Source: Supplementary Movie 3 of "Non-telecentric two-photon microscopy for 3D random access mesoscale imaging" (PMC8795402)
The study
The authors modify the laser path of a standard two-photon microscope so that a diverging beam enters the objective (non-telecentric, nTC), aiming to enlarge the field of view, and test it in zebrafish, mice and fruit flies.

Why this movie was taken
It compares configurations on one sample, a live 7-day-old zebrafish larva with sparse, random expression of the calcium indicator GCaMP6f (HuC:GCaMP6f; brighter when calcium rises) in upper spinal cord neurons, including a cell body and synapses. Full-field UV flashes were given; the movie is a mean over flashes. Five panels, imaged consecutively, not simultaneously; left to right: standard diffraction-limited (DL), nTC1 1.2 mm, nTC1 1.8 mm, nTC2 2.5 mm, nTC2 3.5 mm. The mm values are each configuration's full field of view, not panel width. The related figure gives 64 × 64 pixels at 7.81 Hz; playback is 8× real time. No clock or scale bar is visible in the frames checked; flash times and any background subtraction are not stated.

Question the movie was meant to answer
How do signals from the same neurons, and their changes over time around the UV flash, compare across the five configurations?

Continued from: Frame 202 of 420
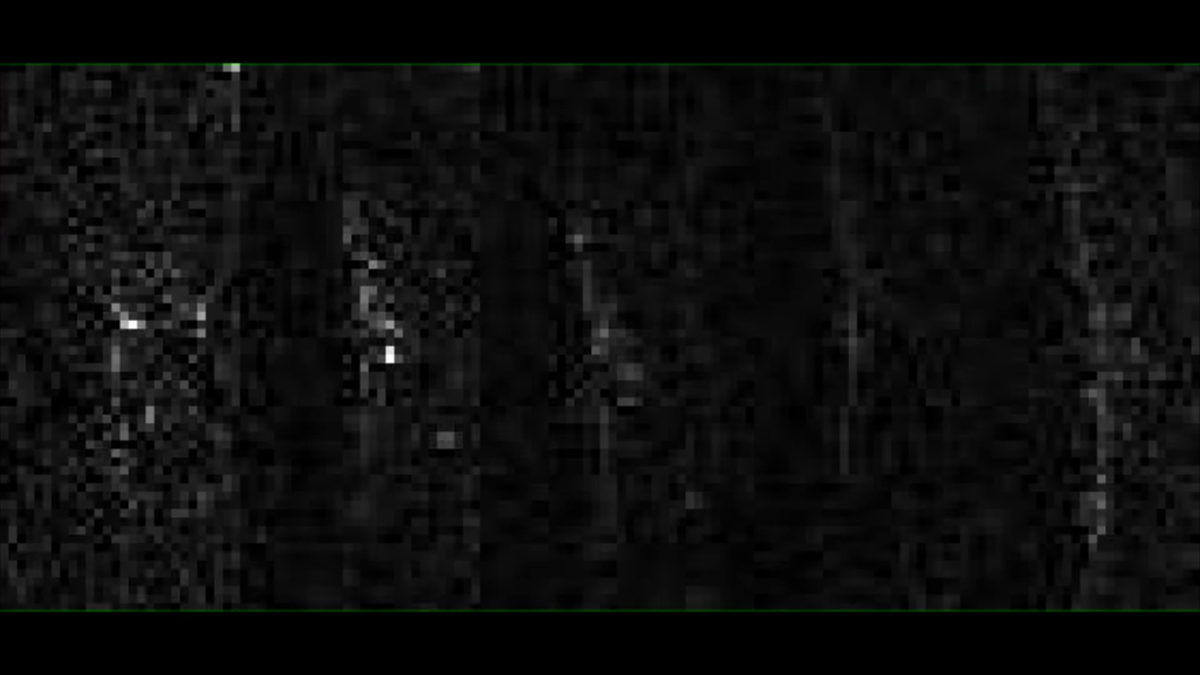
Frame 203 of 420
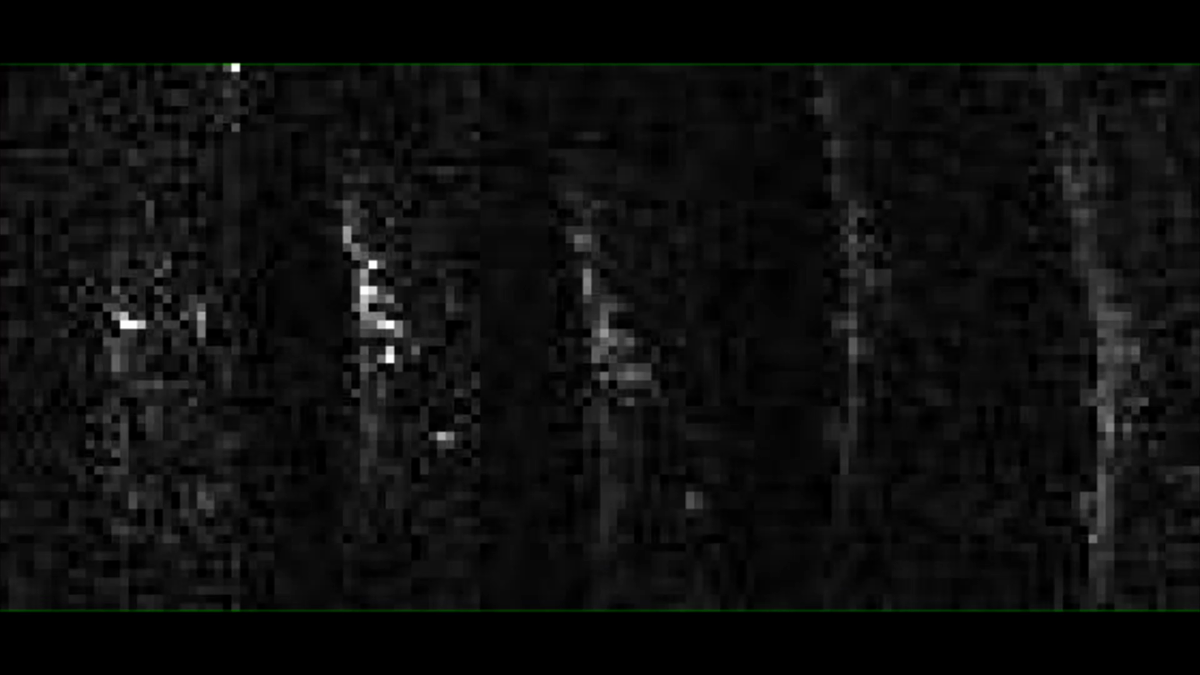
Calcium influx continues to outpace clearance in the replayed response. In nTC1 1.2 mm, GCaMP6f climbs from grey to near display white at several upper and middle cluster sites, and the neurite joins them as a continuous line. As in the first showing, near-simultaneous gain along the process fits spikes or shared synaptic drive opening channels at many sites. The lowest spot barely changes in total, consistent with its bright baseline, while the separate spot beyond the cluster brightens.

The nTC1 1.8 mm neurite and cluster and both nTC2 traces nearly double as well, becoming longer and more continuous, so in proportion the four nTC recordings rise alike. In DL the upper spot gains a little more and the lower one does not, because most of its rise came in the previous frame; that earlier jump could be noise in a dim signal or a real difference in the sampled processes.

Compression may sharpen this step, but it cannot explain a gain that then builds at the same sites in separately recorded averages. As a replay, it adds no independent evidence.

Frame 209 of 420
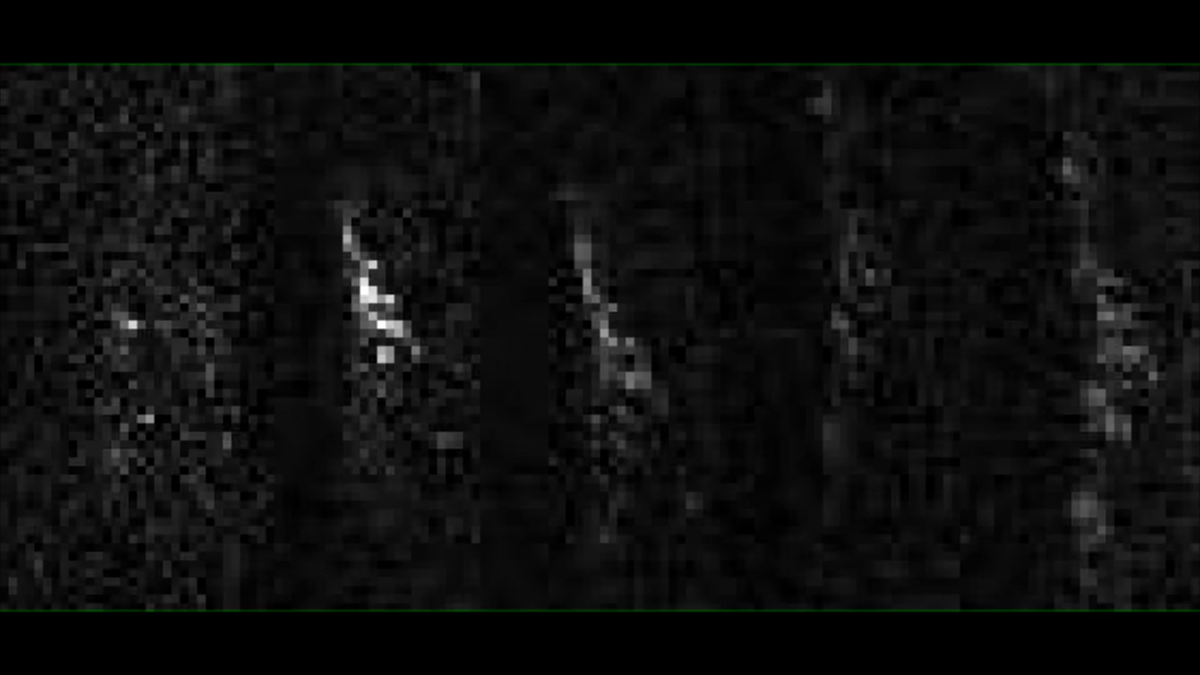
The replayed response peaks, and calcium then behaves differently in the main structures and the smaller compartments. In nTC1 1.2 mm, GCaMP6f stays bright and continuous along the neurite and cluster, so influx and clearance look close to balance, although saturation could flatten a peak; the lowest spot only flickers. The other four recordings peak within two movie frames and then sag.

The separate spot beyond the cluster dims steadily, and its nTC1 1.8 mm counterpart does the same while the neurite there dips by about a third. A faint process below the cluster also fades in both. This is consistent with thin neurites or boutons clearing calcium faster because they have more membrane per volume, or simply receiving briefer drive.

The nTC2 2.5 mm trace weakens by about half and the 3.5 mm trace becomes patchy. In DL, the upper site narrows while a lower one climbs and holds.

The sequence is the one shown 66 movie frames earlier, including its noise, so it adds no independent evidence of reproducibility. What does count as repetition is that the separate spot fades first in two separately recorded nTC1 averages.

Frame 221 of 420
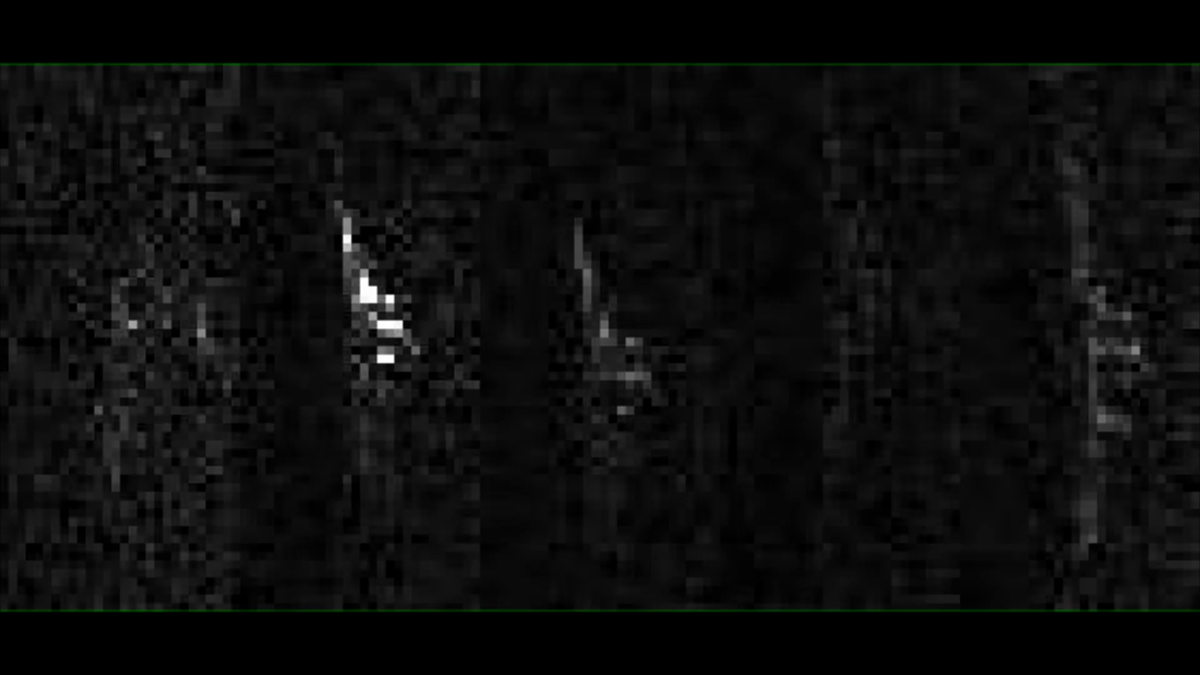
Calcium makes a second climb in the bright cluster sampled by nTC1 1.2 mm, while the other recordings sustain their response before all begin to clear. GCaMP6f strengthens in the upper and middle sites and along the neurite, and the lowest spot goes from grey to display white. Late in the interval the neurite and the dimmer signal linking these sites thin, leaving discrete bright spots. Boutons or soma regions may hold calcium longer than thin neurites, but saturated spots could be falling unseen.

The nTC1 1.8 mm cluster recovers early, holds for about seven movie frames and then weakens. The nTC2 3.5 mm trace regains its first peak in the middle of the interval before dimming, while 2.5 mm holds and then sinks toward background. In DL the lower spot fades first, and the upper holds until the last few movie frames. A shared start of the decline suggests that one flash-locked drive ends for all of them.

This is a replay of the same average. The differences between panels therefore gain no independent support from being seen again.

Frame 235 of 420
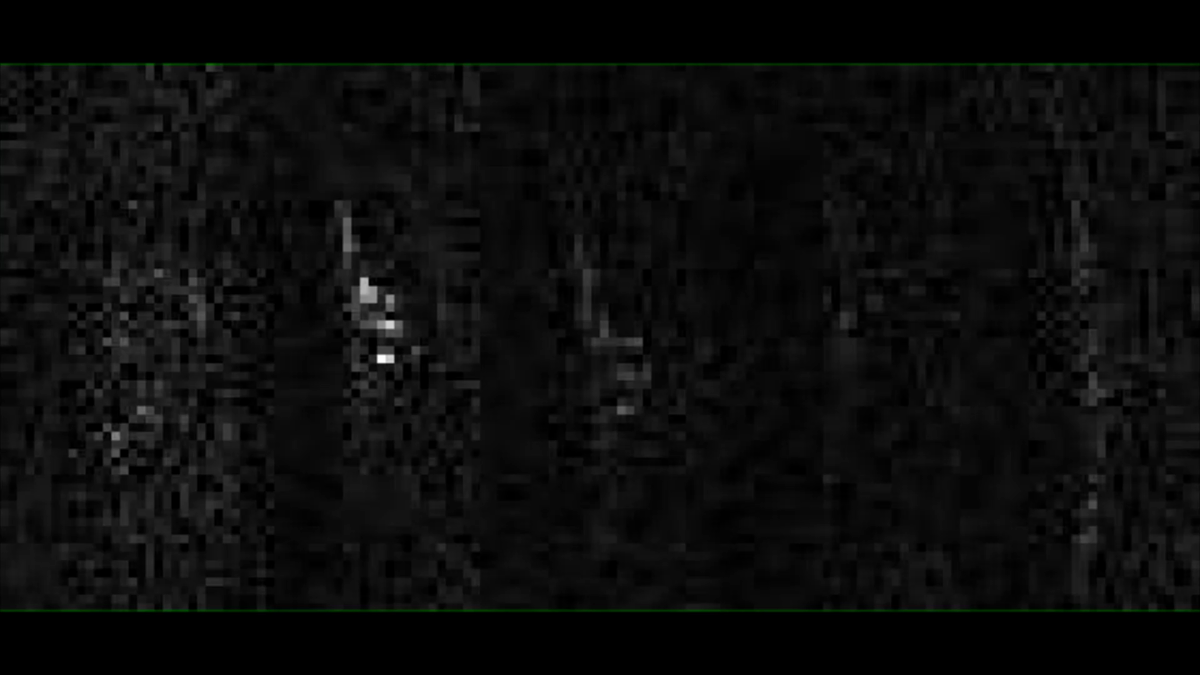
The average ends and restarts near the beginning of this interval, and the replayed opening then shows calcium clearance overtaking influx. At the splice two DL spots and the nTC2 2.5 mm trace jump up while nTC1 1.2 mm and nTC2 3.5 mm step down. Opposite steps in one frame belong to the join between the last and first frames of the average, so the neurons need not fire again.

In nTC1 1.2 mm, GCaMP6f then fluctuates around a high level until the last few movie frames, when the neurite and the upper and middle sites fall together, with the middle site only slightly behind. Spiking or synaptic drive is probably easing. The lowest spot remains brightest, consistent with a high baseline or slower clearance.

The nTC1 1.8 mm cluster recovers midway, then fades with its neurite. The DL spots hold for several movie frames and then drop, the 2.5 mm trace fades, and the 3.5 mm trace loses its side spots but keeps a faint line. Replay repeats noise as faithfully as neuronal activity, so agreement with the earlier showing adds nothing.

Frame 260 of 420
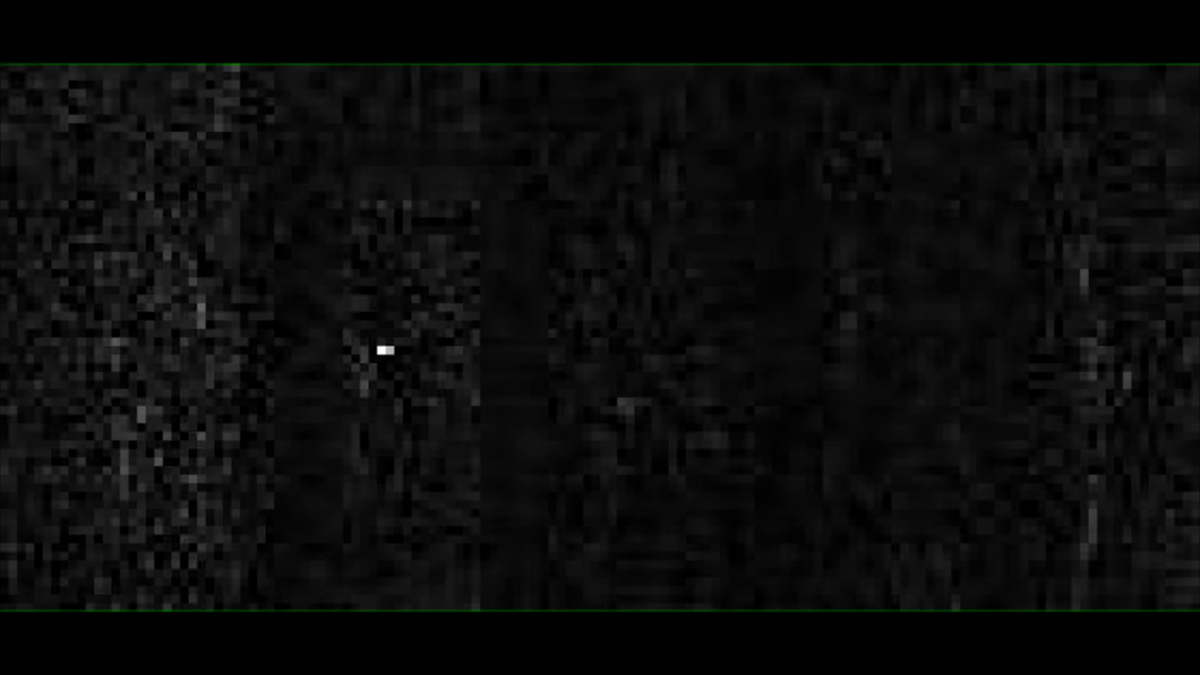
Calcium falls back to baseline in most of the neurons sampled by nTC1 1.2 mm, as pumps and exchangers outpace what influx remains. GCaMP6f in the neurite and the upper and middle cluster dims nearly in parallel, with a half-time of about eight movie frames: 1.1 s if each is one scan, about 2 s if the file plays at 30 frames per second at the stated 8×. That is slow for the indicator alone, so activity probably tapers off and does not stop at once. The nTC1 1.8 mm neurite fades about twice as fast, leaving a faint lower spot. The nTC2 3.5 mm line and DL spots only flicker.

The lowest nTC1 1.2 mm site dims to grey while spread over two rows, then returns as a compact white spot one row nearer the upper cluster. Its summed light changes much less than either row alone, so this is mainly a shift of light. The middle site fades without moving, which argues against the whole tissue moving; local displacement, or a responsive site fading beside a resting one, remains possible. The counterpart spot in nTC1 1.8 mm spreads toward its cluster in the same phase, so the shift is not confined to one recording.

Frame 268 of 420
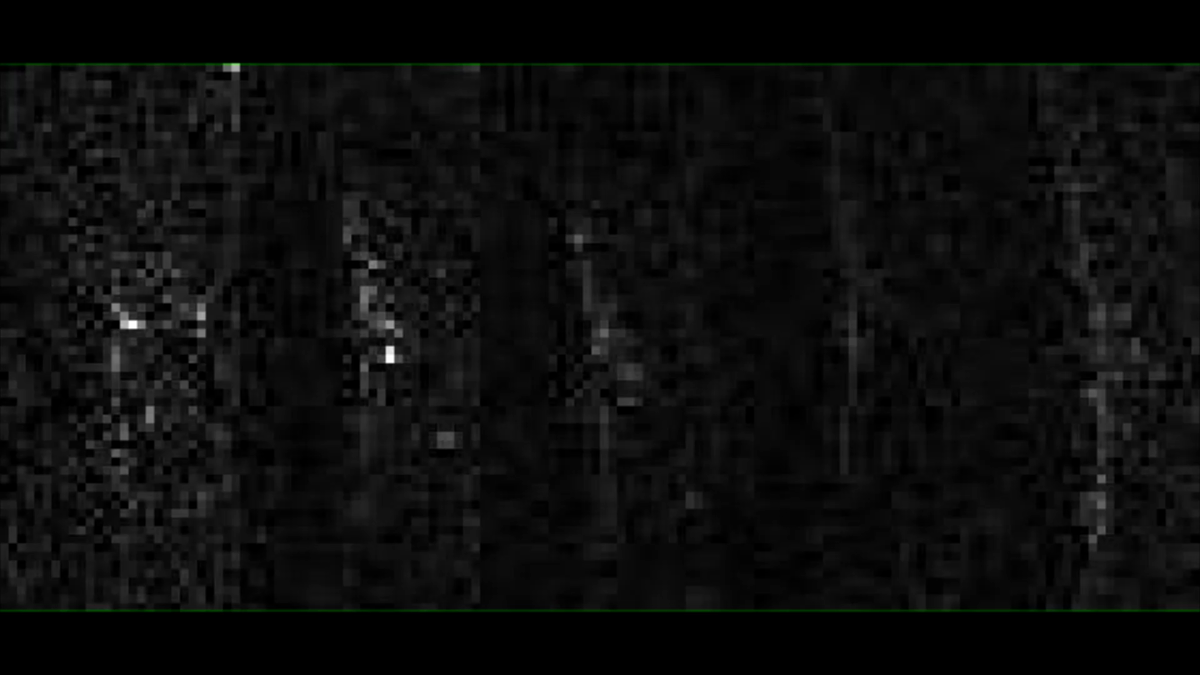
These neurons stay near calcium baseline until the last movie frame, then GCaMP6f rises together along the neurite and cluster in both nTC1 settings, at the separate spot beyond them, along both nTC2 traces and at the DL spots. Before that, the lowest nTC1 1.2 mm site only flickers between grey and white, and a small nTC1 1.8 mm spot lingers faintly, fitting resting fluorescence.

The jump is the third showing of the same onset. It lies inside the averaged sequence, well away from the splice, so it marks a change in the neurons, probably channels opening after the flash in all five separately recorded averages. The opening of the average is a different state, already active and partly decayed.

In the same frame the lowest site switches from a wide spot to a tall one as light returns to its outer row. Calcium influx at one fixed spot would not darken the inner row, so a small displacement locked to the response, such as a twitch, is possible; so is a site that brightens beside one that the flash suppresses. The rise takes only about three or four movie frames overall, as expected for a quick indicator, but its exact speed cannot be read here.

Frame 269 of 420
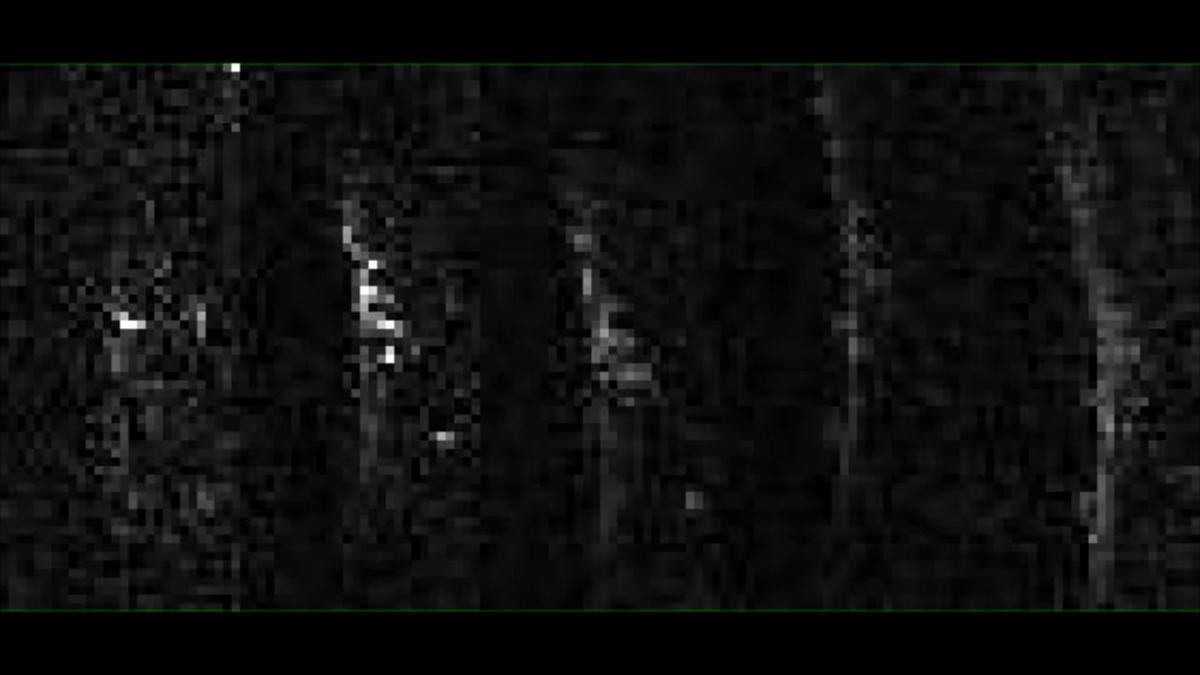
The neurons sampled by nTC1 1.2 mm are still gaining calcium, one movie frame after the onset. GCaMP6f goes from grey to white at the upper and middle cluster sites and fills in the neurite, while the lowest site stays bright and in place. The separate spot beyond the cluster also brightens. The nTC1 1.8 mm neurite and cluster and both nTC2 traces rise in similar proportion, the traces becoming longer and more continuous, and the upper DL spot gains only a little because it rose most in the frame before.

With no further shift of the lowest site, tissue movement does not explain this gain. Continuing influx through channels opened by spikes or synaptic drive does, because all five recordings were at rest two frames earlier and now climb toward their own maxima. The average is not restarting here. The frame is the third showing of the same moment, so it adds no independent response.

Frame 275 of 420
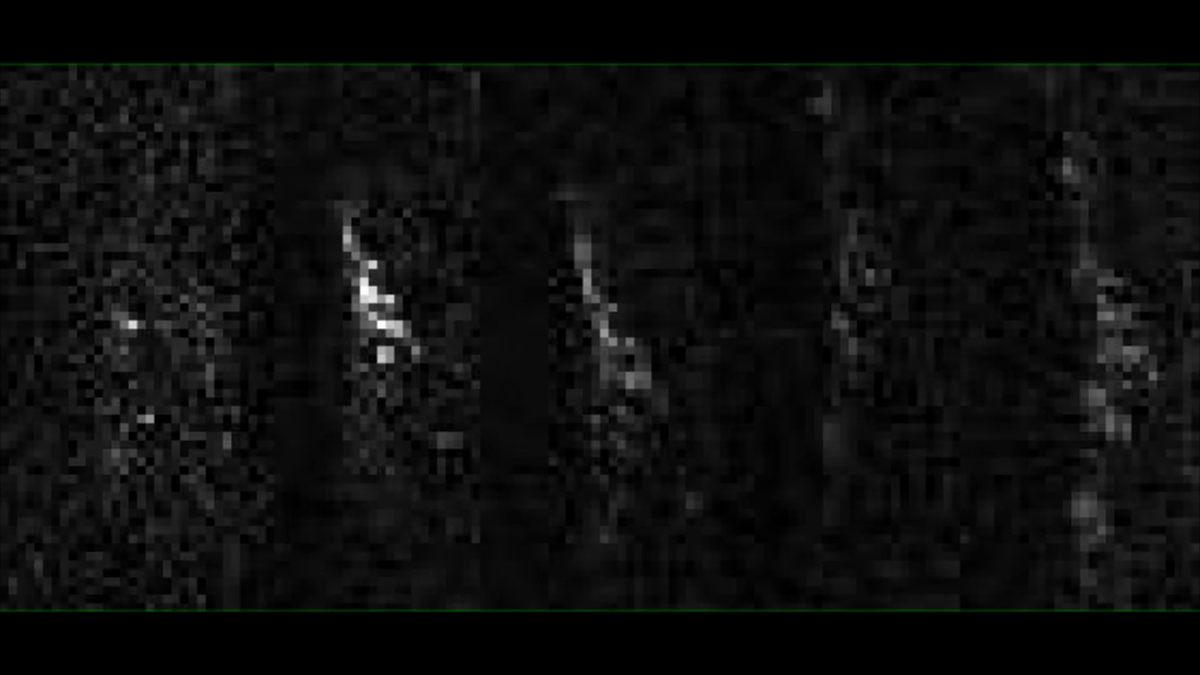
The main neurite and cluster sampled by nTC1 1.2 mm hold high calcium just after the evoked onset, while thinner parts around them clear. GCaMP6f stays bright and continuous there, and the lowest site only flickers. The separate spot beyond the cluster dims steadily but remains visible, losing about 60% of its gain. Its nTC1 1.8 mm counterpart loses about the same share but starts dimmer, so it nears background sooner, and the faint process below the cluster fades in both. These may be small boutons or thin neurites with faster clearance, or another neuron with briefer firing.

DL, nTC1 1.8 mm and both nTC2 traces peak in the first two movie frames and then sag, most strongly in 2.5 mm, while 3.5 mm breaks into patches. In DL the upper site narrows while a lower one climbs and then dips. A peak followed by partial decline is what a strong initial burst and weaker continuing drive would give.

These are the frames after the onset, shown for the third time, so the early declines belong to the evoked response and not to activity before it.

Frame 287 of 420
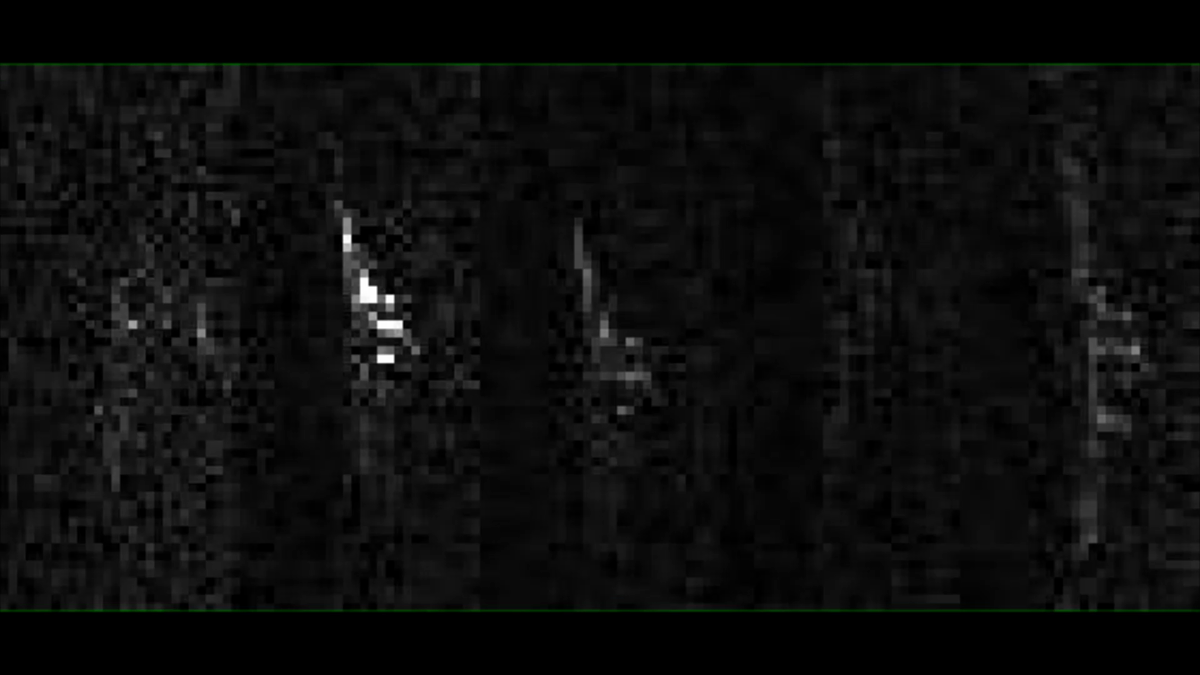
The neurons sampled by nTC1 1.2 mm gain calcium a second time within the evoked response. GCaMP6f climbs to display white in the upper and middle cluster within about six movie frames, the neurite brightens by about half, and the lowest spot goes from grey to white. Renewed spiking or synaptic drive could cause this, on top of the abrupt first rise. Dimmer signal along the neurite and between sites then thins, leaving discrete bright spots that are probably boutons or soma regions with sustained influx or slower clearance.

The other recordings take part in a weaker form. The nTC1 1.8 mm cluster recovers from its sag and holds for about seven movie frames, the nTC2 3.5 mm trace regains its first peak, and 2.5 mm recovers slightly before sinking. In DL the lower spot fades while the upper holds and dims last. The second phase is therefore shared, but its size differs between recordings, perhaps with the sampled volume or with changing activity.

The lowest nTC1 1.2 mm spot flips between tall and wide repeatedly while staying near the outer row, so its shape alone is a poor measure of movement.

